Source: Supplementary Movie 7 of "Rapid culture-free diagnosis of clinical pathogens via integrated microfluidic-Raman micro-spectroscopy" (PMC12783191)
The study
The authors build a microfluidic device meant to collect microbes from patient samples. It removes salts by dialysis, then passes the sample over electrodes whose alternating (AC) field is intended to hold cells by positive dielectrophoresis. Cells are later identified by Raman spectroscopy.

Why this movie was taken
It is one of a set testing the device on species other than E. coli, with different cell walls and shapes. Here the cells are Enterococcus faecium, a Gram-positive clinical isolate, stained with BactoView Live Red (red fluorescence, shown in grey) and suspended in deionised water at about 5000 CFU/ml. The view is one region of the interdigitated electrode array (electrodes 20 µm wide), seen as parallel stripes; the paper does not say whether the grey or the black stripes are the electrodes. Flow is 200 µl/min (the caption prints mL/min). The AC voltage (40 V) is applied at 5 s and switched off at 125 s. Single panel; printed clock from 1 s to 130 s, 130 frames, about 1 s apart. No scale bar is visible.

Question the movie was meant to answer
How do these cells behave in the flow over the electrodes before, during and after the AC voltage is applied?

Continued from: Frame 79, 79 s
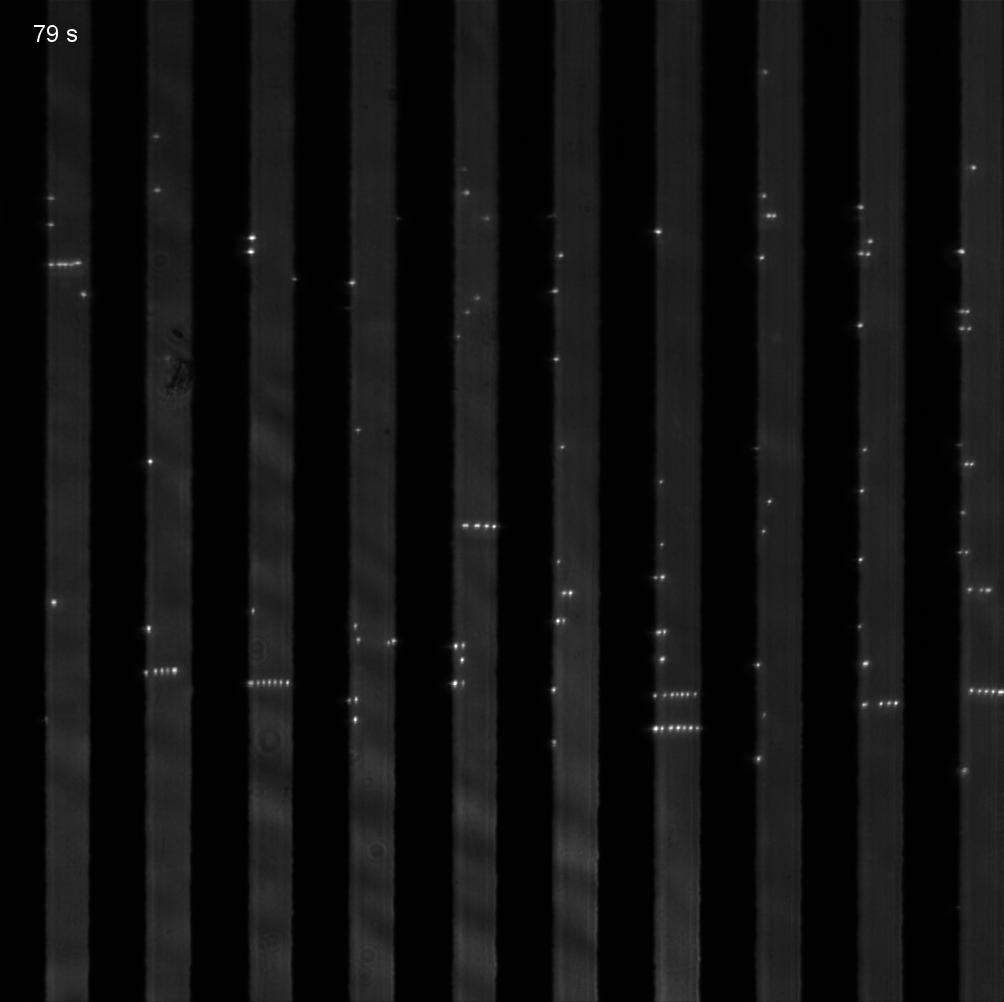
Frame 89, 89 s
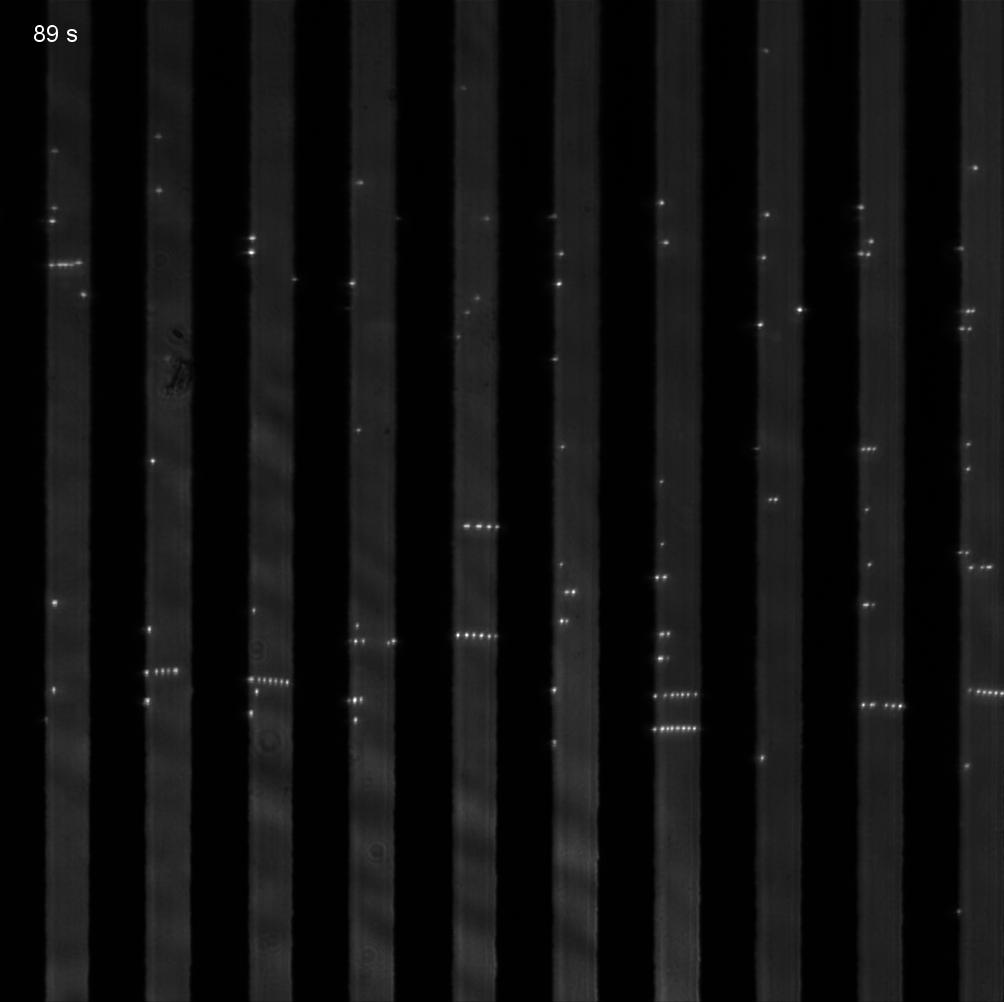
The trapped *E. faecium* are now consolidating, with chains forming from cells already held as well as from new arrivals. On the fifth stripe, two doublets and a single cell stay at separate sites until 82 s, then by 84 s are replaced by one straight row of about five spanning the stripe. The matching number suggests whole groups slid together and joined by dipole attraction. Likewise, two eighth-stripe cells are replaced by a doublet by 81 s, and a ninth-stripe single becomes a row of three by 82 s.

The seventh stripe's two long rows barely change, supporting the idea that a spanning chain has little room to grow. On the third stripe, new cells settle beside the full row instead of lengthening it clearly.

Captures continue on several stripes, including a rare one at the eighth stripe's opposite edge by 87 s, but retention is imperfect. Cells vanish from the fifth, eighth and ninth stripes. One ninth-stripe loss after 87 s coincides with an arrival level with it on the eighth, possibly escape and recapture.

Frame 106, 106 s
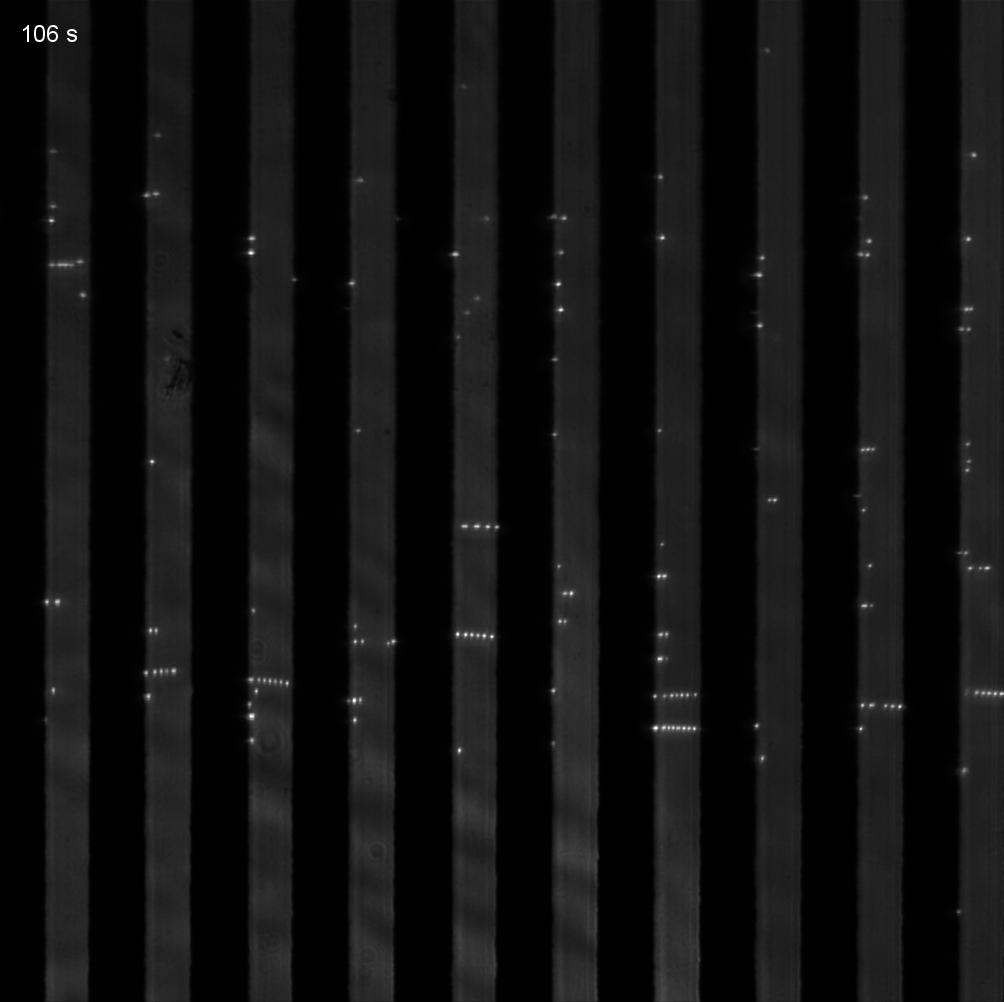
The field still holds and collects *E. faecium*, but growth has shifted from long chains to small groups. Single cells become doublets across the edge at one site on the first stripe, two on the second and one on the sixth, and new captures appear on most stripes. The long rows on stripes three and seven barely change, which strengthens the idea that a chain spanning the gap has little room to grow.

The fifth stripe's full row is a partial exception. A cell lands beside its edge end at 99 s and leaves that site between 101 and 102 s, just as the row brightens by about 14% and its points sit closer together, so the cell was probably drawn in. A cell that appears at 103 s about one stripe period farther along is then more likely a separate capture.

Slipping is both local and shared. A cell on the seventh stripe slides alone at about 92 s, but between 99 and 100 s cells on seven stripes shift along their edges by about 1 to 5 µm, mostly the same way, again fitting a brief flow disturbance. The eighth stripe's rare opposite-edge cell vanishes in that second. A bright cell on the usual edge nearby is already there at 99 s, so it is not the same cell recaptured. Another eighth-stripe cell, held on the usual edge from 92 s, is also gone by 101 s.

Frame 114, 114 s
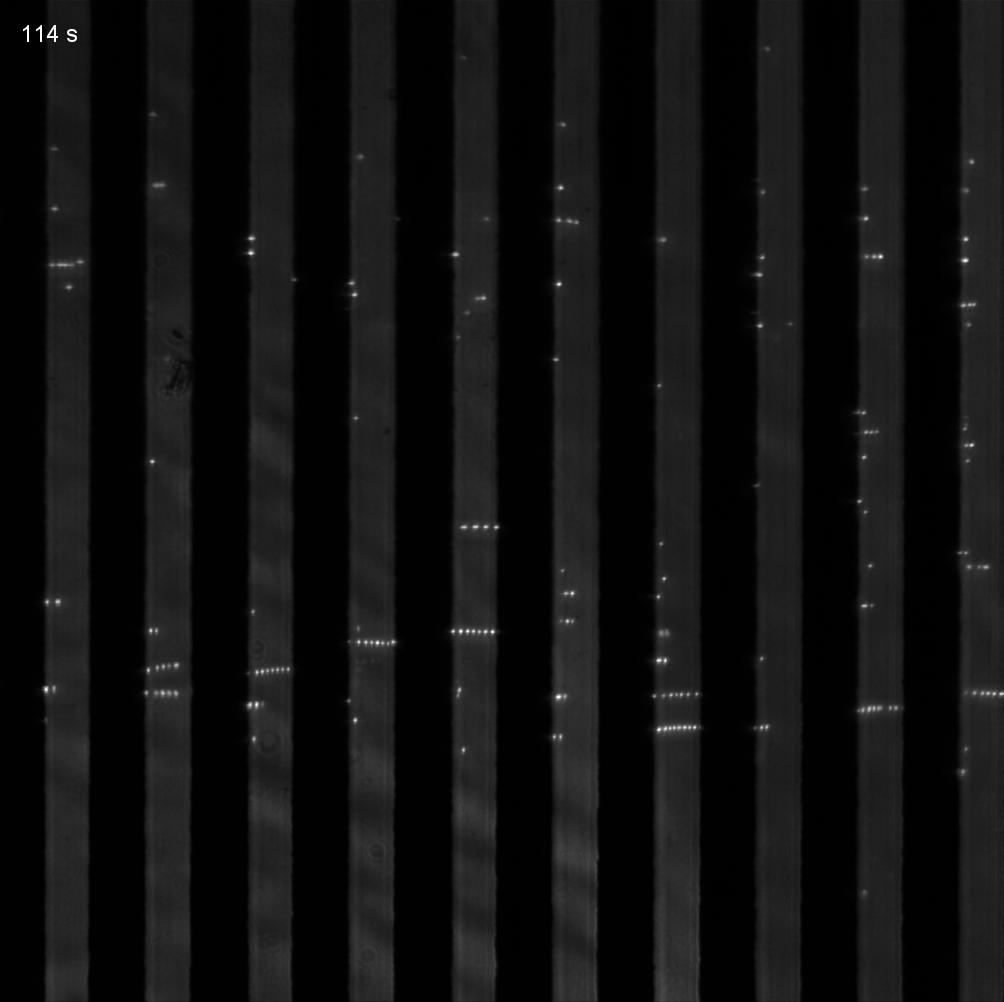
The trapped *E. faecium* have resumed building long chains, so the shift to small groups at 106 s was temporary. On the fourth stripe, cells gather into a row of about four by 111 s. Between 113 and 114 s that row disappears, while a doublet and a far-side pair on the same stripe become one row of about seven. The four probably slid along the edge and filled the gap, drawn in by dipole attraction.

Two bursts of rearrangement occur. By 110 s, separate cells on the eighth stripe become a row of three, and the ninth's split row fills in. At 113–114 s, groups on several stripes shift together while the stuck cells stay put, again fitting brief flow disturbances that bring groups within dipole range.

A second-stripe site grows to about five cells. The fifth stripe's full row gains about one by 111 s, so a spanning chain can still pack tighter. An eighth-stripe doublet vanishes between 109 and 110 s, its fate unclear.

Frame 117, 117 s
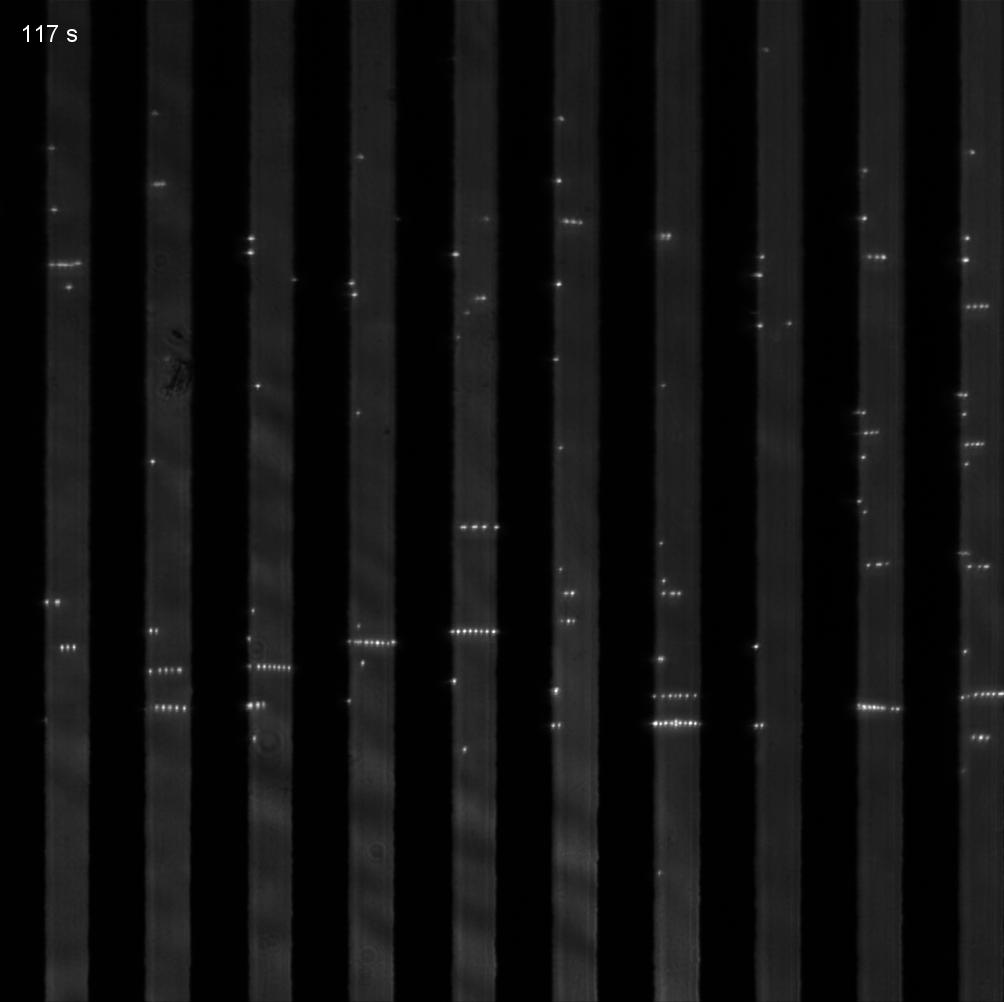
The field is merging held *E. faecium* into longer rows, and this interval shows directly that small groups travel intact to do so. On the seventh stripe a doublet, blurred by motion at 114 and 115 s, slides along the edge and by 116 s has joined a single cell as a row of three. On the ninth, a doublet and a single cell become another three: at 116 s both sites look faint, as if the doublet crossed within one exposure.

Spanning rows also keep packing. A cell lands beside the ninth stripe's long row at 115 s and by 117 s has gone, while the row is denser, so it was probably drawn in. The fourth and seventh stripes' rows also look fuller, so my earlier idea that a finished chain has little room to grow was too strong.

Most groups slide one way, but a second-stripe row goes the opposite way, so local forces matter besides any flow surge. New captures continue, while two eighth-stripe cells vanish between 116 and 117 s, fates unknown.

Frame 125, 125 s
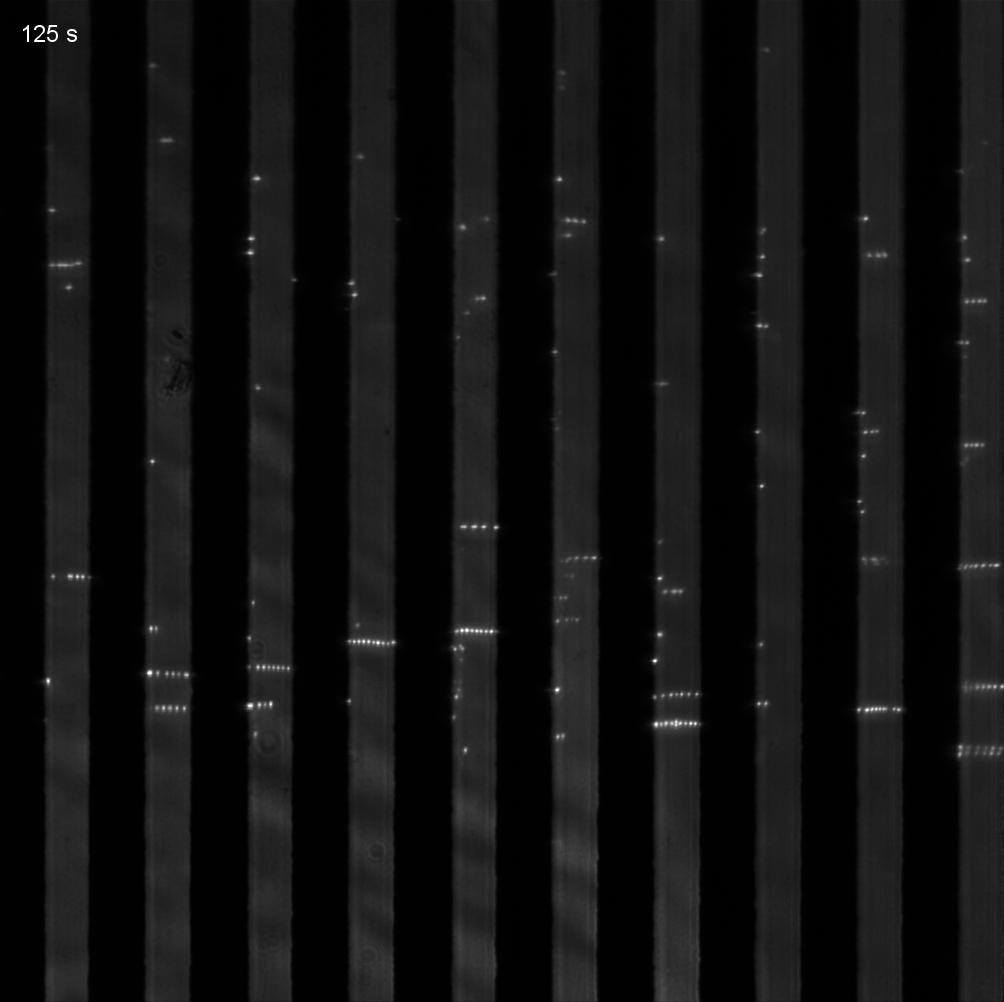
The field still holds *E. faecium* at the scheduled switch-off: at 125 s the long rows remain straight and most cells stay at their edges, so release has not visibly begun. The cut-off probably falls later within this second.

After a quiet stretch to 122 s, rearrangement resumes. By 124 s a doublet and a row of three on the first stripe are replaced by one row of about five farther along, probably by sliding and joining. The second stripe's row of five lengthens to about seven and now spans the gap.

Between 124 and 125 s, the tenth stripe's neighbouring doublet and trio become a spanning row of about seven. Groups on the sixth, ninth and tenth stripes appear faint or doubled, probably because they moved during the exposure, so the tenth's paired lower rows may be one chain recorded twice. Because new rows are still forming, this burst looks more like a flow disturbance than loss of the field. New cells are also held on the eighth stripe by 124 s.

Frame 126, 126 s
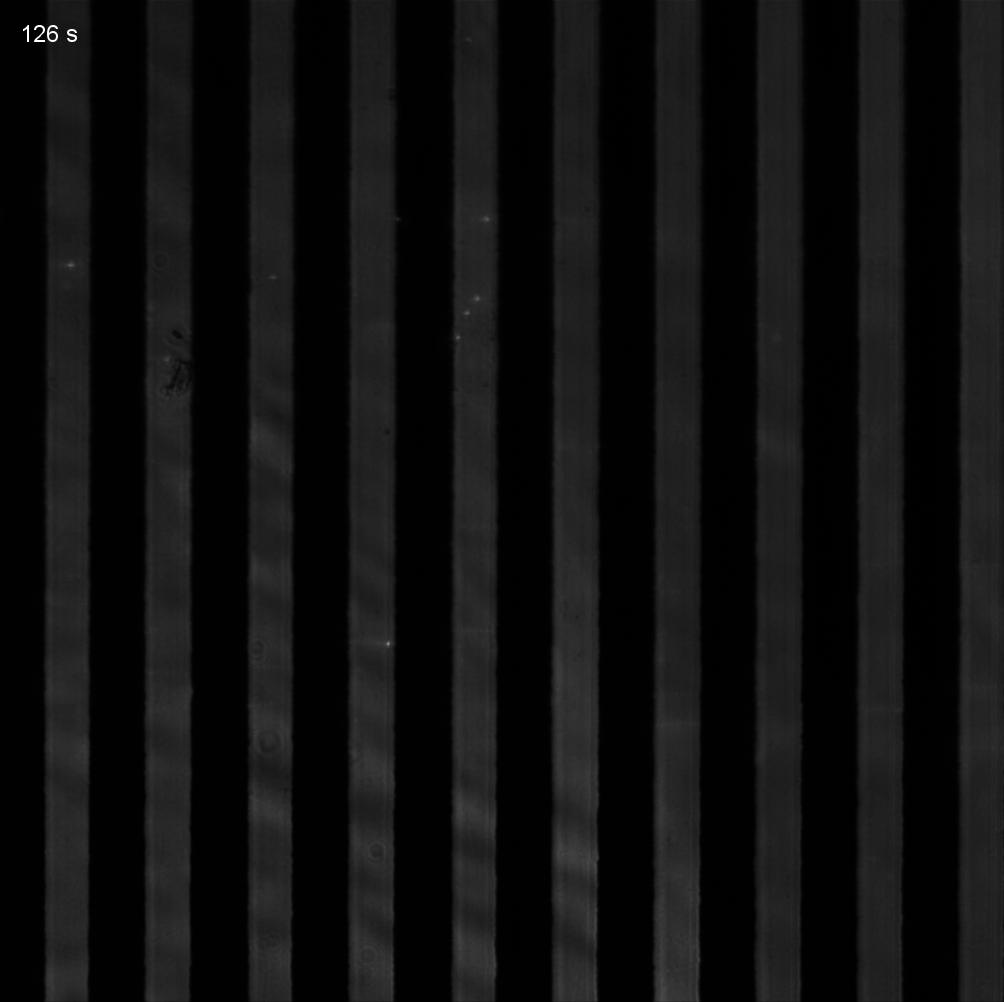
The field has evidently switched off: within one frame, flow sweeps away nearly all the trapped *E. faecium*, including every long row. Capture took two minutes to build but release takes about a second or less, so dielectrophoresis, not adhesion, was holding these cells. The burst at 125 s was therefore at most the last movement before cut-off.

Faint, continuous lines lie across the stripes where several of the longest rows were, and broader, softer bands cross all ten grey stripes at similar levels, even where no row stood. They probably record cells streaming away during the exposure, many out of focus and some from electrodes outside this view. They show that the main flow runs across the stripes, only about 3° off square, but not which way it goes, so whether the capturing edge faces upstream stays open. Whether the chains broke apart or left intact is too fast to see.

The fifth stripe's oblique trio and most other original cells stay. The bright points left within the former rows on the first and fourth stripes lie where cells were already stuck before the voltage, so no captured cell demonstrably adhered. The original third-stripe cell has left its place; a faint point at the same level, about 8 µm across the stripe, may be that cell pulled loose.

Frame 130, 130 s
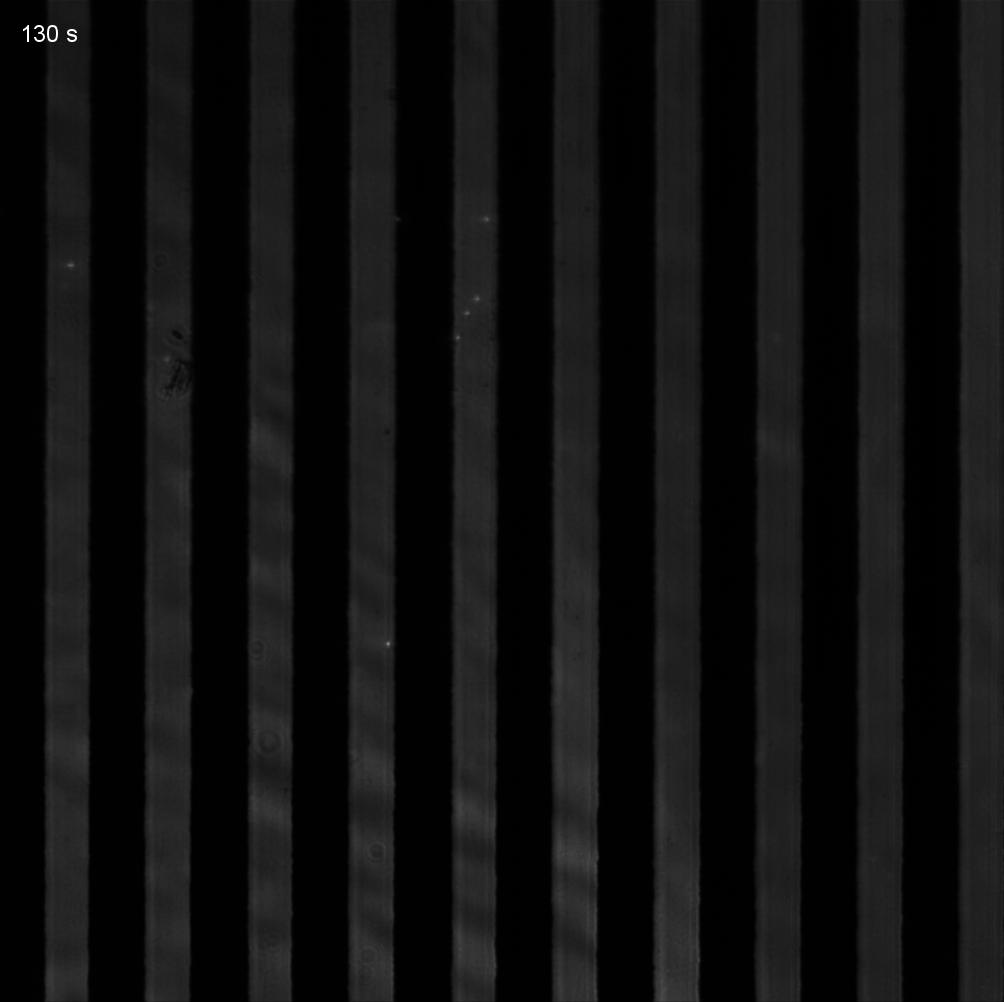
With the field off, the array stays cleared: no new *E. faecium* settles from 127 to 130 s, although cells should still be arriving if flow continues. During the voltage, new captures appeared every few seconds. Retention therefore needs the field and leaves no lasting trap behind, as expected if the induced dipoles vanish with it. Free cells probably cross too fast to register as points.

The last loose cells leave by 127 s: a faint one on the third stripe and another near the far end of the fifth, visible at 126 s, are gone, as are the faint lines and bands across the stripes. The third-stripe one may be the original cell that lost its hold at cut-off; the other was probably a late-released capture.

Every point that stays through 130 s, including the bright cells on the first and fourth stripes and the oblique trio, matches a cell stuck before the voltage. Captured cells therefore show no firm sticking here, and their release is complete as far as can be seen, though this does not test viability.

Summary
*E. faecium* cells polarise in an AC field, are drawn to field maxima and attract one another as induced dipoles. Before 5 s, about eight stuck cells were visible and none accumulated. From 7 s, new cells settled almost entirely at one edge of the grey stripes, probably the electrode gaps. Resolved points rose to nearly 70 by 48 s and about 190 by 117 s. Doublets grew into rows across the stripes, some spanning them by 74–79 s, through single arrivals, groups landing together and sliding groups. Holding was imperfect: groups slipped along edges, often in bursts shared by many stripes (as at 47–50, 72–74, 99–100, 109–110 and 113–117 s), and some cells vanished. At 126 s nearly all trapped cells left within about one frame, and none settled through 130 s.

The points that remain at 130 s match cells present at 1 s, so no captured cell demonstrably adhered. One original cell, on the third stripe, was still in place at 125 s and gone from it at 126 s, so it detached at cut-off and did not fade.

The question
The movie answers this clearly for visible capture and release, but only partly for efficiency and mechanism. Before voltage (1–4 s), cells do not accumulate; free cells probably pass too fast to see. During voltage (7–125 s), they are caught at edges, retained against flow and assembled into rows, as at 51, 79 and 117 s. After switch-off (126–130 s), they are swept away and capture stops. Voltage dependence and edge location strongly support positive dielectrophoresis. Release smears show flow running across the stripes. Its sense is less certain: the few losses paired with a gain on the neighbouring stripe mostly run from the tenth-stripe side toward the first (seven of eight). AC frequency is not given here, cells over black stripes may be hidden, and escaping cells are uncounted. The movie therefore gives no capture efficiency, viability or replicate-to-replicate variation.

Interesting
1. Stuck cells seem unnecessary as chain anchors. Rows on the first and fourth stripes include cells present at 1 s, and the first-stripe row moves less than 1 µm from 51 to 117 s. But spanning rows on the fifth and seventh stripes, with no stuck cell, stay within about 2 µm for over 60 s. Anchoring therefore has low support. Test by fixing cells at chosen sites and comparing nearby chain growth and sliding.

2. Row units may be pairs. Taking a stripe repeat as 40 µm, points sit about 2–3 µm apart, wider than one coccus; one fifth-stripe row is looser, near 4 µm. Some bright points also split into two or more (eighth stripe, 12 s; third stripe, 40–48 s) without gaining light, so they held several cells. Units could be end-to-end diplococci, separated cells or chains with dim members. Confidence is low; high-resolution membrane imaging or chain-dispersed cells would test this.

3. Long rows cluster along one stretch of neighbouring stripes, while the adjacent end stays almost empty at 117 s. At release, smears cross all ten stripes at about the same level as these rows, so the lane probably extends beyond the view. This favours uneven delivery along streamlines, though electrically driven flow could also concentrate cells there. Tracer beads with voltage on and off, reversed flow and repeats on other array regions could separate these explanations.

